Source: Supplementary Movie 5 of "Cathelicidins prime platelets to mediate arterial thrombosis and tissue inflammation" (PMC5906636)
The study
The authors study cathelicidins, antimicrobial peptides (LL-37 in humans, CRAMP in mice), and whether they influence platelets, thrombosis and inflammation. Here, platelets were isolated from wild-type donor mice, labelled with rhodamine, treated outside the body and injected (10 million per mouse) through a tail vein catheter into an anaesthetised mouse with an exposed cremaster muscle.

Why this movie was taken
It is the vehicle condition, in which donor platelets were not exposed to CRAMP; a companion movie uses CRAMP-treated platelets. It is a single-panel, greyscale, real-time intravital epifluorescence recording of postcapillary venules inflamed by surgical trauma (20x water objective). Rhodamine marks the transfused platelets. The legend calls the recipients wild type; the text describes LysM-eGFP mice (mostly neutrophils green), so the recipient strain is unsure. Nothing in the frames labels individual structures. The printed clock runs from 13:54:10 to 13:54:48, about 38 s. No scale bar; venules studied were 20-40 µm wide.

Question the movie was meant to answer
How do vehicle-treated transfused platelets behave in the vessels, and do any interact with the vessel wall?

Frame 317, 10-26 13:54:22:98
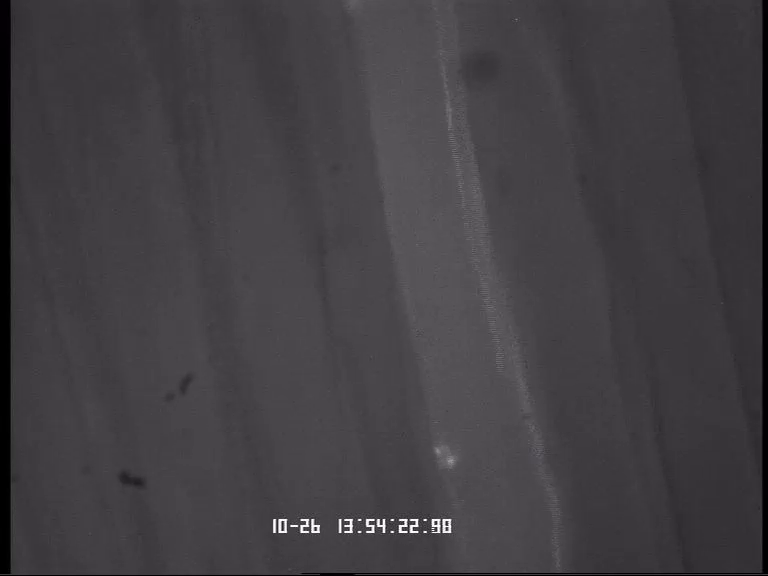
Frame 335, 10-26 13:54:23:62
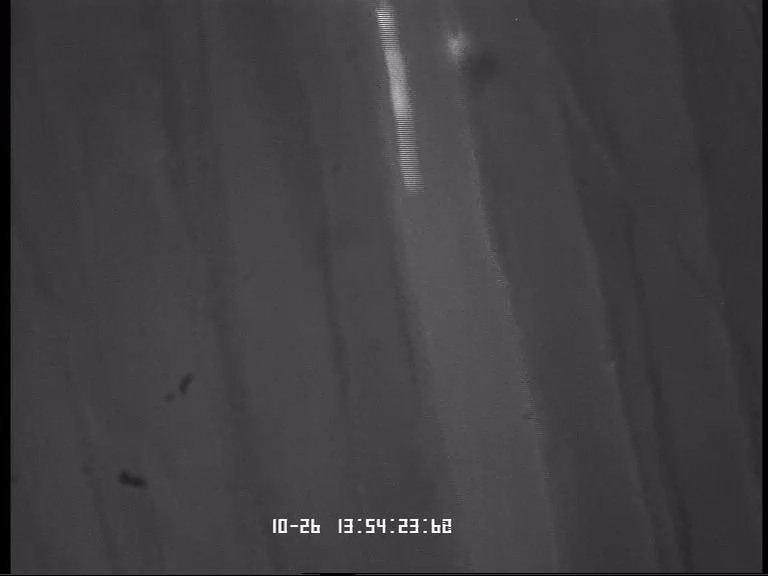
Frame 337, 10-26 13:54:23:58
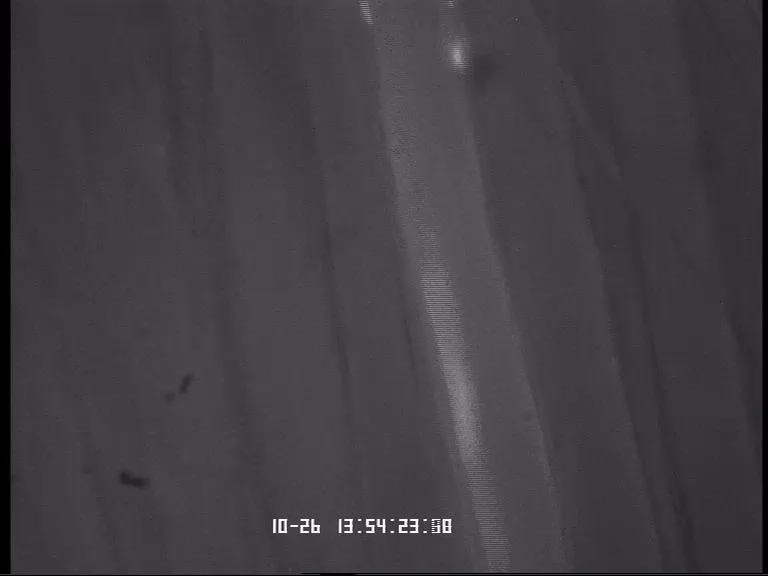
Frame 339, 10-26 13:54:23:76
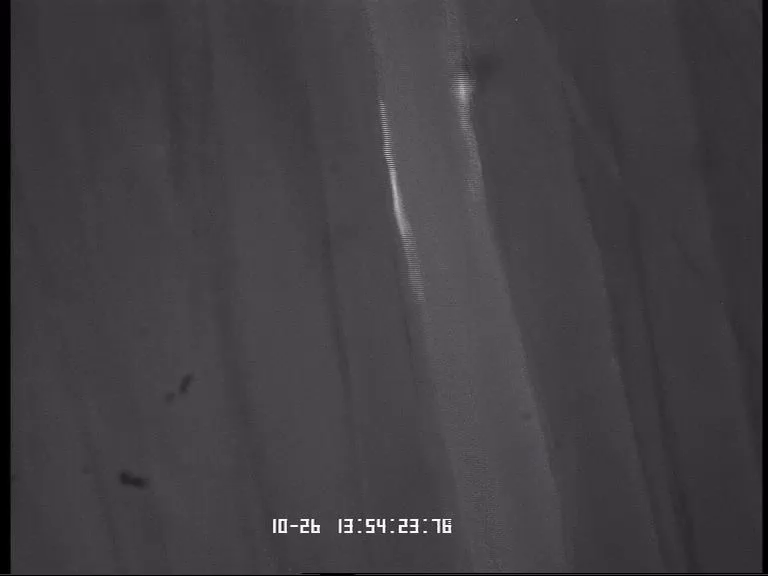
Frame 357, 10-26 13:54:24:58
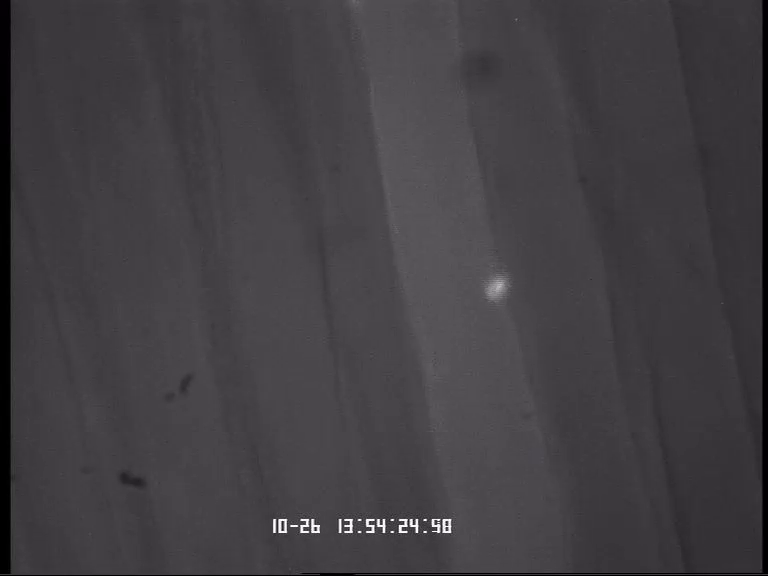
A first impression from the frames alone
Larger rolling bodies could be recipient leukocytes stained by rhodamine that escaped from the donor platelets. Seen: many labelled bodies are cell-sized, some are ring-like or have bright lobes on a dimmer patch, and they move like rolling leukocytes; the venule lumen is also paler than muscle. Established: rhodamine 6G given intravenously stains circulating leukocytes and platelets, including their mitochondria. The exact rhodamine compound and wash are not given here. Inference: dye carried over in the injected suspension, or released by damaged platelets, could stain host cells. A leukocyte with no donor platelet would then be counted as a transfused platelet. The notes considered GFP leak-through and leukocytes carrying platelets, but not dye transfer. This matters because a treatment that damages or activates platelets might also change dye release.

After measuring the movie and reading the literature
Some rolling "platelets" may be white blood cells
In a movie meant to show injected labelled platelets, ten slow bright objects measured at their sharpest are several times brighter, and mostly larger, than platelet-sized specks in the same movie and look more like white blood cells, but the movie cannot show what they are or how they became fluorescent.

What matters most cannot be tested here: no marker says whether a body is a leukocyte, and nothing shows whether dye moved from donor platelets to host cells. The movie can show only size, brightness, pattern and motion.

About 20-25 slow, bright bodies pass along the venule in 38 s (by eye). I measured ten of the sharpest, one video field at a time, against six platelet-sized specks. All ten bodies have more integrated signal than any speck (10,400-28,400 against 955-2,595). Diameters at 20% of peak are 14-23 pixels against 7-14; one body, at frame 721, hardly differs in size from the largest speck. Five of ten show two or more bright lobes, four show one, and in one the fields disagree.

One body, frames 299-321, behaves like a rolling cell: its lobes turn steadily through 140 degrees over about 42 pixels, the sense expected on the left wall. This does not generalise. An automatic test found clear turning in 1 of 3 testable tracks here and 2 of 9 in Movie 6. Movie 6 does show similar lobed bodies.

I therefore infer, at about 70%, that the ten measured bodies are mostly leukocytes. I claim nothing for the unmeasured passages. Clumps or strings of platelets remain possible: a chain of specks is visible at frame 135.

Why such cells would fluoresce is open. The lumen glows steadily in both movies but is dark in the paper's GFP images, which hints at dye in the blood, though the optics were not matched. Leukocytes carrying several labelled platelets would explain the lobes, but the paper finds only about 0.27% of neutrophils with transfused platelets after vehicle. Dye carry-over faces a dose problem: from the stated labelling, and assuming 10^9 platelets per mL, at most about 0.25 µg was injected, whereas a published protocol uses about 125 µg to stain leukocytes. I put the proposed transfer at 15%.

The source paper names rhodamine-6G and describes two spins, correcting the first reader. It counts any platelet still for one image as tethering; I found no size limit or discussion of large bodies in what I read. That intravenous rhodamine 6G confuses platelets with leukocytes is already in print, in a paper that treats ex vivo labelling as specific. What is left is a caution about these two movies, testable by injecting the cell-free supernatant or by imaging a donor platelet antibody together with a leukocyte marker.

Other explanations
(a) Leukocytes carrying several labelled donor platelets, about 25%. For: discrete lobes in 5 of 10, a crescent on a dim disc, patches that turn with one cell. Against: Fig. 6c shows only about 0.27% after vehicle, and its gating (Supplementary Fig. 5b) takes a percentage of neutrophils; labelled rollers would need strong enrichment in this venule. That blood came from the vena cava after imaging, so enrichment is not excluded. (b) Clumps or strings of donor platelets without a leukocyte, about 20%. For: a chain of platelet-sized specks is visible at frame 135, several bodies have 2-4 separate peaks, two spins can clump platelets, and 4-30 platelets could give the measured signal. Against: a dim cell-sized patch around the lobes and the rigid rolling of one body. (c) LysM-eGFP neutrophils through the filter, about 10%. For: text and Methods use such recipients. Against: the legend says wild type, GFP cells in Fig. 6b are solid discs, and GFP does not explain the bright lumen. (d) Donor leukocytes stained in the preparation, about 5%. Against: should be rare; purity is not reported in the passages read. (e) Single platelets enlarged by blur, interlace or saturation, about 5%. Against: 10 of 10 exceed 6 of 6 specks in integrated signal, and blur does not add signal; a few very bright platelets are still possible.

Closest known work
Nearest: PMC3176312 (opened): intravenous rhodamine 6G stains all blood cells, so platelet aggregates cannot be told from leukocytes; it treats ex vivo staining of purified platelets as specific. Same pitfall; what is left as new is only the suspicion that it also applies to ex vivo labelled donor platelets, which is untested here. PMC1550823 (opened): donor platelets stained with rhodamine 6G and washed four times, leukocytes stained separately; more washing, no transfer test in the passage read. PMC2246221 (opened): 5 mg/kg rhodamine 6G to stain cremaster leukocytes; dose and rolling rates. PMC7432940 (opened): platelets and leukocytes given different dyes, which avoids the confusion. PMC8037568 (opened): genetic platelet label; no transfer test in the passages read.

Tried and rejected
Went against my reading: the rotation test failed in 2 of 3 testable tracks here and in 7 of 9 in Movie 6; half-maximum sizes are smaller than the first estimate and one body nearly matches a speck; 4 of 10 bodies show a single peak; a string of platelet-sized specks exists; the dye dose is about 500 times low. Corrected: the first size estimate (22-33 px, fixed threshold) is replaced by the 20%-of-peak size. Automatic tracks are fragments (39 here), so passages were counted by eye. The first small-track comparison (n=3) is replaced by; those ten bodies and six specks were hand-picked for sharpness. Streaks could not be turned into a cell count, so Fig. 6a was not reproduced. Unlabelled rolling leukocytes were not searched for, for want of a positive control. Movies 1-4 (carotid, other labels) were not opened. Searches found no paper testing this dye transfer; they cover titles and abstracts only.

